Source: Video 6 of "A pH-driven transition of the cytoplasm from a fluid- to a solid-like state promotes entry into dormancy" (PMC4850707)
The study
The authors ask how eukaryotic cells enter a dormant state when energy runs out, and examine the physical properties of the cytoplasm using particle tracking, mechanical tests and cell wall removal in budding and fission yeast.

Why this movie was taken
It belongs to the tests of the mechanical behaviour of fission yeast (Schizosaccharomyces pombe; wild-type strain L972 according to the methods), whose elongated shape is normally supported by the cell wall, and to the checks on enzymatic wall removal. Cells were energy-depleted for 2 h before imaging in glucose-free EMM5 medium (pH 6.0) with 20 mM 2-deoxyglucose and 10 μM antimycin A, which block glycolysis and mitochondrial respiration. They were then filmed in phosphate buffer, pH 6.0, with the same inhibitors plus wall-digesting enzymes. Single brightfield panel, no fluorescent marker. The printed clock runs from 0 to 89 min over 90 frames, about 1 min apart. No scale bar is visible in the frames supplied.

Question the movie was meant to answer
What happens to the cells, their shape and their wall material while the wall is being digested under energy depletion?

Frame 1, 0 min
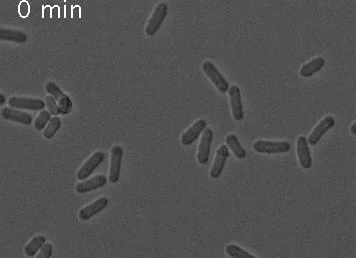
These fission yeast cells are rods because a stiff wall of α- and β-glucans with an outer galactomannan layer holds them that way. In growing cells, turgor of about 1 MPa (PMC10274794) pushes the membrane against this wall, while microtubules and actin direct new wall synthesis to the tips. The rod shape is therefore stored in the wall, and in other work an energised cell that loses its wall becomes a round spheroplast (PMC3240611), because a fluid cytoplasm offers little resistance to membrane tension and pressure. Here, 2-deoxyglucose and antimycin A have blocked glycolysis and respiration for 2 h, so ATP should be very low and growth, wall repair and motor-driven mixing largely stopped. The enzymes now test whether the starved cytoplasm can hold a rod without its casing, or whether the cells round up or burst.

At 0 min the wall still appears to be doing its job: the separate cells are straight-sided rods with blunt, rounded ends, and none is visibly lysed. The crowded left cluster is the exception. There a dark, rounded, granular body overlaps one rod, and three short cells look paler inside than the rest, so some of these cells may already be in a different state, although overlap and focus could contribute. Some short cells lie end to end or side by side, probably sisters from divisions before depletion. Brightfield contrast comes from refractive index and does not separate wall from cytoplasm here, so early thinning of the wall could go unseen.

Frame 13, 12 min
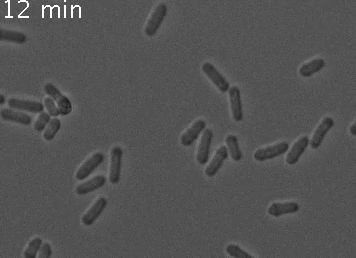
The energy-depleted cells keep their rod shape through the first 12 min of enzyme exposure: none rounds up, bulges at a tip or division site, shortens measurably or bursts. Most of them also barely turn, typically only 1-4° per minute, so adhesion to the glass or to neighbours still holds them. The few that move do so as rigid bodies. One cell in the chain of three swings round within a single minute, between 7 and 8 min, and comes to lie between its neighbours with its length and width unchanged, and another rod enters at 2-3 min and settles by about 5 min. Fission yeast does not swim, so this is probably thermal jostling and fluid flow acting on poorly attached cells.

The newcomer has a shoulder near one end, most likely a division scar, an old wall feature rather than enzyme damage. Digestion probably takes time to work through the galactomannan and glucan layers. The retained shape therefore fits a wall that still bears load, and does not yet test whether the cytoplasm alone could hold a rod. No wall material is seen coming away.

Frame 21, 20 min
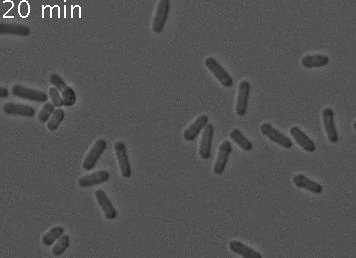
The energy-depleted cells still behave as stiff rods at 20 min, but they have begun to turn much more freely. A typical cell turned only 2-4° per minute up to 18 min; over the next two minutes it turns about 8-11° per minute, without bending or changing size measurably. So many cells loosening together suggests that their hold on the glass and on one another is weakening, perhaps because the enzymes are eroding the outer galactomannan, although a brief flow could have started some of them moving.

Contacts change too. In the chain of three, the outer cell parts from the middle one at about 14-15 min. The middle cell then swings upright, its other neighbour touches it from 18 min, and by 20 min the two have turned to lie almost end to end. The end-to-end pair above also opens a gap. The rods turn in different senses, which fits passive jostling. The shoulder stays at the same end of its cell as that cell turns, supporting a fixed wall feature. With no cell rounding and no wall visibly shed, a load-bearing wall remains the simplest explanation.

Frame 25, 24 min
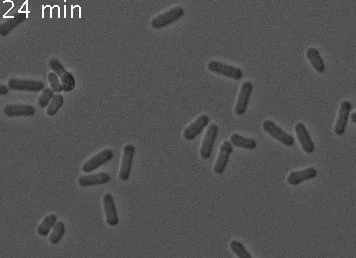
The starved cells are still rigid rods at 24 min, so about 24 min of enzyme exposure has not visibly released them from their wall-set shape. Loosely held cells keep turning in every interval, typically by 6-10° per minute, each by its own amount and in its own sense, while their length, width and blunt ends stay the same. Because this pivoting persists, ongoing Brownian rotation of cells with weakened attachment explains it better than one brief flow. A micrometre-scale rod in watery buffer can turn tens of degrees in a minute without using any ATP.

Adhesion differs between cells. The short cells in the left cluster shift together between 23 and 24 min without losing their contacts, and the lower sister-like pair also travels as a unit. Residual wall material probably still bonds them, so wall digestion has not dissolved these contacts. No cell rounds up, bursts or visibly sheds wall, and the cytoplasm's own stiffness remains untested.

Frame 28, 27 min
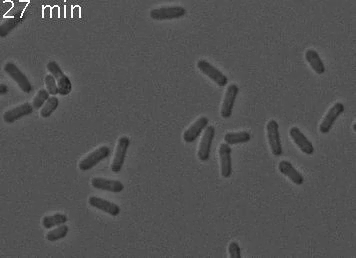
The starved cells remain stiff rods at 27 min, and their movement now looks more clearly like thermal rotation than flow. Individual cells reverse direction: the uppermost cell tilts further from 24 to 25 min, then swings back almost level, and the short cell at the upper right rocks upright before returning near its starting angle. The shouldered cell turns steadily through roughly 60°, with its shoulder fixed at the same end. None of these motions requires cellular work, and none bends or shortens a cell measurably.

Contacts still differ in strength. The lower sister-like pair rotates together while staying side by side, so its bond transmits torque. The short cell near the centre pivots about its neighbour's end, as if held at a small patch. One long rod swings away from the left cluster, so it was probably only resting there. With no rounding, lysis or shed wall, any digestion has not yet visibly compromised the load-bearing layer.

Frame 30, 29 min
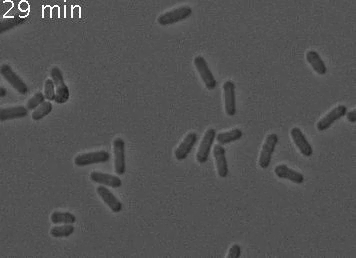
The starved cells are still straight rods at 29 min, with no rounding, tip outgrowth, lysis or released wall. The wall, or whatever now carries the load, still fixes their shape.

Passive rotation continues. The long cell at the right of the central group holds its tilt to 28 min, then swings through about 30° by 29 min without bending. The formerly touching rods beside the central short cell drift apart. That short cell rocks one way and back, keeping its end-to-end contact while both partners shift toward the neighbouring rod, so this bond is probably adhesive.

Shoulders and faint cross-bands look clearer in a few cells at 28-29 min. The lower right cell looks club-shaped, with one broad end and a notch beside it. These are probably old division scars brought into profile as cells roll or shift focus. Local yielding of a weakened wall is possible, but it would need to grow in later frames.

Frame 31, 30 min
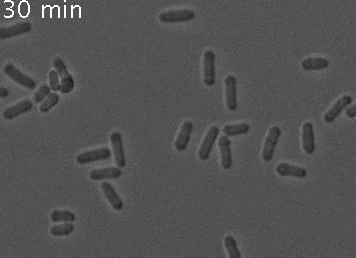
The starved cells still keep their rod shape at 30 min, but fluid flow is probably moving them along with thermal rotation. Most cells in the centre, right and left cluster shift in roughly the same direction, whereas the lower sister-like pair and the uppermost cell hardly translate. That difference argues against stage drift alone and suggests the pair is better anchored to the glass. Flow therefore deserves more weight than my last notes gave it. Several cells also turn by tens of degrees without measurable bending or shortening, including the short cell at the upper right.

The left cluster keeps its core contacts as it moves. The club-shaped cell's broad end and notch have not grown, which favours an old scar over progressive yielding. One clustered cell has a rounded, bulbous end in both frames; overlap or tilt could explain it, but local yielding is possible. No lysis or released wall is visible, so the bare cytoplasm remains untested.

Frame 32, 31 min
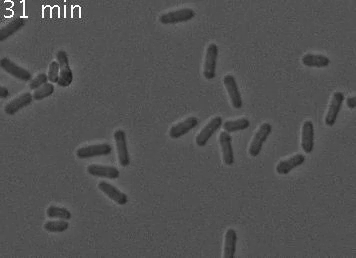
The starved cells still hold their rods at 31 min: none has rounded, burst or visibly shed wall, so the wall most likely still bears the load. The club-shaped cell swings through roughly 45° while its broad end and notch stay in place and do not enlarge, behaving like fixed wall features. The rod right of the central group now shows a clearer waist as it turns and drifts. Because a fainter notch was already there, rolling of an old division scar into profile is more likely than new yielding. The clustered cell's bulbous end has not grown.

Most cells again shift the same way by unequal amounts, fitting weak flow plus thermal rotation. The lower sister-like pair now travels with them, so my suggestion that it was better anchored to the glass looks wrong; its cells do stay bonded to each other. At the far right, the tilted rod swings away from its neighbour, so that contact was weak.

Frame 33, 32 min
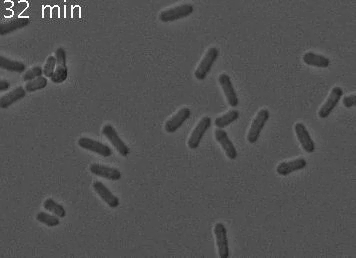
The starved cells still carry a rod-holding structure at 32 min, most likely residual wall, because they turn through tens of degrees without bending, shortening or rounding. Neighbours turn in opposite senses, such as the two upper rods of the lower-left group, which fits thermal rotation. Many cells also shift broadly the same way by unequal amounts, so weak flow still contributes.

The rod right of the central group now shows a much fainter waist. A wall yielding locally should keep its defect or enlarge it, so this favours an old scar rolling out of profile. The rod below the central short cell shows a clearer shoulder, probably for the same reason, and the club-shaped cell's broad end has not grown. The clustered cell's bulbous end looks darker and rounder, which overlap with another cell could explain; yielding there remains possible.

The sister-like pair rotates together, so its bond still transmits torque. No lysis or shed wall is visible.

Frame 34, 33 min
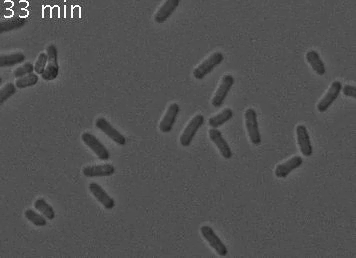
The starved cells still hold their rod shapes at 33 min, so residual wall probably continues to carry the load. The rod above the central short cell turns through roughly 50°, and the one to that cell's right through about 35°, without bending or shortening measurably. Neighbouring cells turn by different amounts, as thermal rotation predicts.

Most cells also shift the same way, but the left cluster and the sister-like pair travel farthest, the central cells less and those at the far right least. Stage drift would move them all equally, so this favours weak, uneven flow. The cluster, the sister-like pair and the central short cell with its lower partner all keep their contacts, so digestion has not dissolved those bonds.

The clustered cell's bulbous end has not enlarged. Its edge seems to cross the rod, so an attached, overlapping cell is likelier than a yielding tip. No cell rounds up, lyses or visibly sheds wall.

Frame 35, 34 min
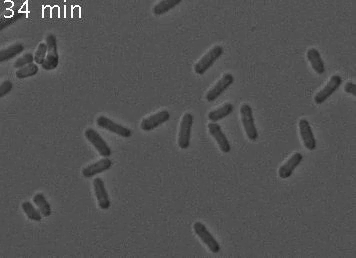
The starved cells still hold their rods at 34 min, so 34 min of digestion has not visibly removed whatever carries the load, most likely residual wall. The clearest test is the two rods left of the central short cell. They start nearly parallel, then swing apart in opposite senses, by roughly 40° and 25°, with no measurable bending or shortening. A simple shear flow should turn parallel neighbours the same way, so thermal rotation is the better explanation.

Most cells also shift the same way again, the left cluster farthest. At the far right, however, the long tilted rod moves clearly while the short cell above it barely moves. Cell-by-cell differences in attachment or Brownian steps are therefore probably important, alongside the uneven flow I suggested.

The sister-like pair turns together, and the central short cell and left cluster keep their contacts, so those bonds persist. The bulbous end and the club-shaped cell's broad end have not enlarged, and no cell rounds, lyses or visibly sheds wall.

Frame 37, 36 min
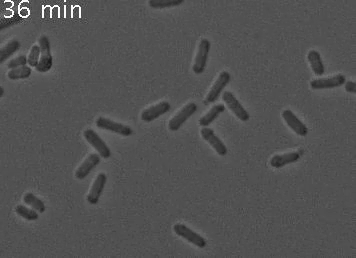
The starved cells may now be showing the first visible wall failure, and it appears at cell tips without any loss of rod shape. At 36 min the club-shaped cell carries a small, faint tag beyond its narrow end, where the outline was clean at 35 min. The tag is paler than the cell body, so it is probably loosened wall with little cytoplasm inside. The upper rod of the central group has a smaller nub at its lower tip, which is less certain. Leaked cytoplasm, drifting debris or a change in focus could also explain these marks, so the tags must persist and move with their cells to count as wall loss.

If the wall is opening there, turgor is not driving a bulge or burst: the club-shaped cell stays elongated and its broad end has not grown. Low turgor, remaining side wall or a stiffened cytoplasm could each account for that. The other cells turn as intact rods, and the sister-like pair rotates together.

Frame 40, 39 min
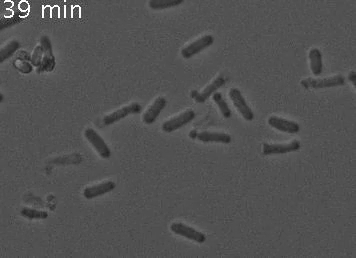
The wall is now failing across the population, yet most starved cells stay elongated. By 37 min the club-shaped cell, the upper central rod, the central short cell and the long rod to the left carry tip knobs. These knobs are as dark as the cell bodies, so my earlier reading of the tag as mostly empty wall looks wrong: they are probably cytoplasm pushing out through a local opening. The rods behind the knobs stay straight instead of draining into them, which suggests little flow. The central short cell shows where this may lead: by 39 min it has swung away slimmer but still rod-shaped, and the faint material where it lay is probably its discarded wall.

Other cells lose their contents. One rod below the long left cell pales and tears at its tip at 37 min, then is a ghost by 38 min; one sister of the pair follows, and a long rod at the upper right tears and pales at 39 min. In the left cluster, two short cells that already looked paler than the others change together at 39 min, one becoming a bright oval and the other granular, probably through lysis, dilution or loss of wall support. Residual wall elsewhere could still explain the retained rods.

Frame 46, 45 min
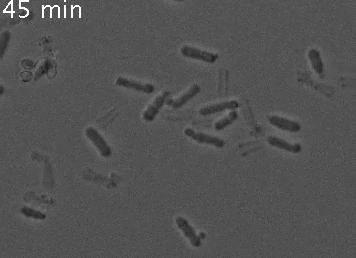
Many starved cells are now sliding out of their walls and staying rod-shaped outside them, the strongest evidence so far that the depleted cytoplasm itself is solid-like. At 40 min the upper central cell is halfway out of its casing; by 41 min it is free, leaving two parallel side walls. The club-shaped and long left cells shed similar sleeves, and the rod below the upper central cell follows by 45 min. Freed cells are about a quarter slimmer and roughly 10-20% longer than before, so squeezing through the opening probably moulds them: the cytoplasm yields under force, then keeps its new form. The knob leads and the sleeve trails, so knobs were probably the leading ends of escaping cells. Residual turgor or elastic wall recoil could push them out without ATP. The freed long cell alternates between curved and straight outlines, probably a set bend seen as it rolls. A thin inner wall layer could remain.

Not every cell keeps its form. The two paler short cells of the left cluster become nearly round by 41 min and stay so, probably because their interiors were soft or already damaged. The rod above the sister pair and the right central rod pale into ghosts within one to two minutes. At 45 min the central-left rod abruptly shows a straight gap across its middle, its upper half now slimmer, probably sisters parting at a septum. The lowest cell develops a knob.

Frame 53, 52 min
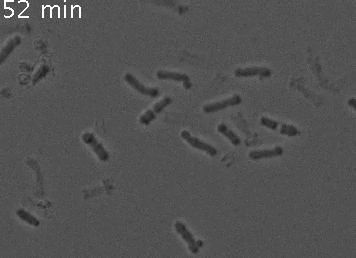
The starved cells that left their walls keep non-spherical shapes while the shed walls decay, so solid-like cytoplasm, perhaps with a thin residual coat, now explains the rods better than an intact casing. The uppermost cell grows a knob at one end by 46-47 min and by 50 min lies free, slimmer and gently curved, with its sleeve left behind. That sleeve and older ones then fade or crumple, presumably as digestion continues. The neighbour of the central-left rod stays bent at its knobbed end as it turns; a fluid cell should round up instead.

The central-left pair, split at 45 min, stays as two blunt, collinear pieces, and the right-hand rod, crossed by bands at 46-47 min, opens a gap by 49 min. The pieces do not round, which fits either sister cells parting at a septum or a stiff cytoplasm breaking. A third rod, to the left, gains a dark patch at one end at 47 min and a pale band across it from about 49 min, so it may be dividing in the same way. Escape is not universal: the lowest cell's knob barely advances, so a knob does not always lead to quick release. The short cell at upper right leaks at its tip from 45-46 min and is a ghost by 47 min, probably through lysis.

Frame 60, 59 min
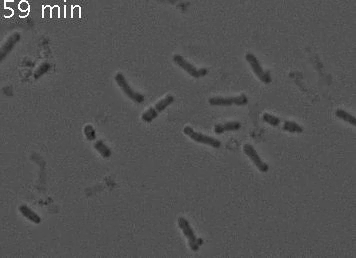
The starved cells keep their non-spherical shapes for another 7 min while their discarded walls continue to break down, which strengthens the case for a solid-like cytoplasm. The best evidence is the hooked cell in the upper centre. Its knob lines up with the rod and looks like a dark ring at 57-58 min, then juts out at an angle again by 59 min. The cell is probably rolling with a fixed bend, since a fluid cell would not straighten and recover the same hook. The curved cell beside it also stays elongated as it turns.

The pale band across the rod to the left opens into a gap at 53 min, and by 54-55 min two pieces are separate: a short oval one with dark specks and a blunt rod. Sisters parting at a septum or breakage could explain this. The oval piece may have partly relaxed, or may be tilted toward the viewer. The two earlier split pairs stay blunt and do not round. The two rounded cells in the left cluster blur and lose their outlines by 59 min, so the bodies that lost their rod shape there do not last. The older sleeves grow fainter, fitting continued digestion, while the lowest cell's knob still barely advances.

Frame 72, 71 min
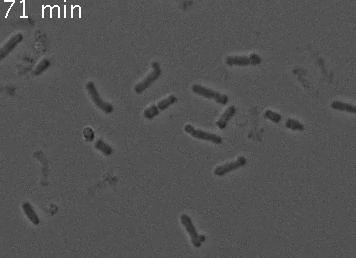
The starved cells mostly hold their non-spherical shapes through another 12 min, and one piece that rounds shows what losing that resistance may look like. The hooked cell repeats its cycle: its knob looks like a dark ring in line with the rod at 61 min, juts out by 63, nearly lines up at 65, and is hooked again at 67 and 71. A relaxing fluid body would not keep regaining the same bend, so a solid-like cytoplasm rolling by thermal rotation, perhaps with a thin residual coat, remains the best explanation. The curved cell and the blunt split pairs keep their forms too.

The oval piece of the left split pair rounds progressively, and by 71 min has a paler interior with a dark rim and specks. This makes tilt alone less likely; water entry, dilution or early lysis probably softened it, while its partner stays rod-like. The lowest cell's knob is stalled. The crumpled wall fragment beside the central short cell is gone by 63 min, through dispersal or digestion, but several older sleeves persist as faint remnants.

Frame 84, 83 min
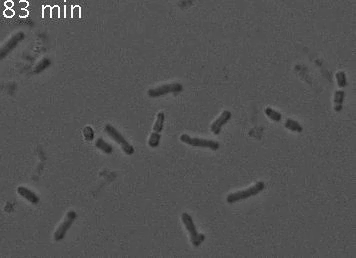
The starved cells keep rods, bends and blunt ends for another 12 min, most of them well after leaving visible walls, and none clearly lyses. The hooked and curved cells still hold non-spherical shapes as they drift out of the field, the hooked one by 81 min. The upper knobbed cell turns and its knob becomes a side spur, probably one rigid feature seen from several angles. A long rod entering from the right touches the right-hand split pair around 75-79 min, then separates without sticking or fusing. These behaviours fit solid-like cytoplasm, perhaps with a thin residual coat.

The central-left pair rotates as a unit between 79 and 83 min despite its gap, so something, perhaps septal remnants, still links the pieces. A new two-piece cell arrives equally blunt.

The left oval piece looks more elongated at 83 min, so tilt may explain more of its apparent rounding than I suggested, though its speckled interior still fits damage. Old sleeves fade further, consistent with digestion.

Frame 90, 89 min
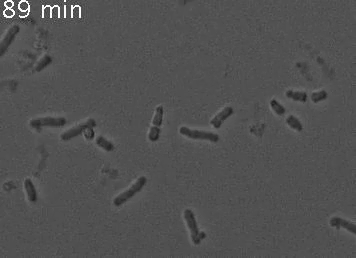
The starved cells end the movie mostly as stiff, non-spherical bodies, many of them 40-50 min after leaving their walls, and none visibly lyses or rounds up in the last 6 min. The upper knobbed cell turns through roughly half a circle while drifting left, keeping its spur at the same end, as a solid body should. The long rod touches the lowest cell at 85-86 min and drifts away, neither body denting nor fusing. The newly arrived two-piece cell swings through about a right angle with its pieces still roughly in line across the gap, so septal or wall remnants probably link them.

The left oval piece remains damaged-looking, with a pale interior and dark rim, and a rod now lies across it. The lowest cell's knob is still stalled, and old sleeves linger as faint remnants.

Overall, wall loss rarely produces round bodies here: only two paler small cells and, less clearly, the oval piece lost their rod shape, while the other survivors stayed elongated. That fits a solidified cytoplasm in most survivors. A thin residual coat cannot be excluded, and an energised comparison is not shown in this movie.

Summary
A rigid wall normally holds fission yeast as rods, and turgor presses the membrane against it. In these starved cells, with glycolysis and respiration blocked, digestion removed much of that support. For about 18 min the cells stayed straight-sided and barely turned. They then rotated and drifted freely to 35 min as unchanged rods, which suggests weakened adhesion plus thermal motion and weak flow. Walls then failed abruptly: tags appeared at 36 min and dark tip knobs on several cells by 37-39 min. From 38 to 52 min many cells slid out of their walls, often knob first, leaving sleeves behind. The freed cells were about a quarter slimmer and somewhat longer, but still rod-shaped, bent or hooked. Several others tore at a tip and paled into ghosts, and two paler small cells became round by 41 min and later faded. Some rods became two blunt pieces between 45 and 54 min. Sleeves then faded, as continued digestion would predict, while most remaining cells kept non-spherical shapes to 89 min. Solid-like cytoplasm best explains this, though a thin residual coat could contribute.

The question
As the wall is digested, most surviving starved cells leave it and do not round up. At 29 and 33 min they are intact rods; the 40-45 min frames show the escape most directly, with slim rods leaving paired side walls. At 52 min rods, bends and blunt pieces lie among faint, crumpled sleeves, and at 89 min these shapes persist beside remnants. A minority lyse, two small cells round, and one oval piece looks damaged. A companion movie of the same study supplies the comparison, in medium with 1 M sorbitol: about half of the glucose-fed cells are round by 90 min of digestion and nearly all by 3 h, while energy-depleted cells stay elongated for 4 h. The answer is clear for visible shape and shed wall, but only partial for mechanism. Brightfield cannot prove that all wall is gone, and the background does not say whether this buffer contained an osmotic stabiliser. That matters, because in other work drug-depleted fission yeast kept cylinders after hypertonic digestion, but most lysed in hypotonic medium (PMC6857596).

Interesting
1. Escape often begins at a tip knob, although the lowest cell's knob stalls from 45 to 89 min. The slimmer, longer freed cells suggest that cytoplasm is moulded at the opening, then holds its shape. Residual turgor or elastic wall recoil could drive exit without much ATP. The sequence is clear, the force uncertain. Varying external osmolarity while imaging stained wall and membrane would test it, and would show how much the retained shape depends on water loss.

2. Some rods become paired blunt pieces that stay roughly collinear, and one pair turns as a unit across its gap. The central-left gap appears within one minute, straight across the middle. Septated sisters may be parting, or stiff cytoplasm may be breaking. I favour septa, moderately. Septum, membrane and nuclear markers imaged before digestion would distinguish them.

3. Fates diverge: some cells lyse within one or two minutes and two round up, while neighbours survive as rods. The two that rounded already looked paler beforehand, so a cell's prior state may matter. Survivors may have solidified more completely, or ghosts may have suffered faster membrane rupture. This is a weak inference from few cells. Another movie of the study points to pH: cells treated with DNP mostly round at pH 7.4 but stay rods at pH 5.5. ATP or pH sensors, particle tracking and a membrane-integrity dye could test whether each cell's prior state predicts its fate.

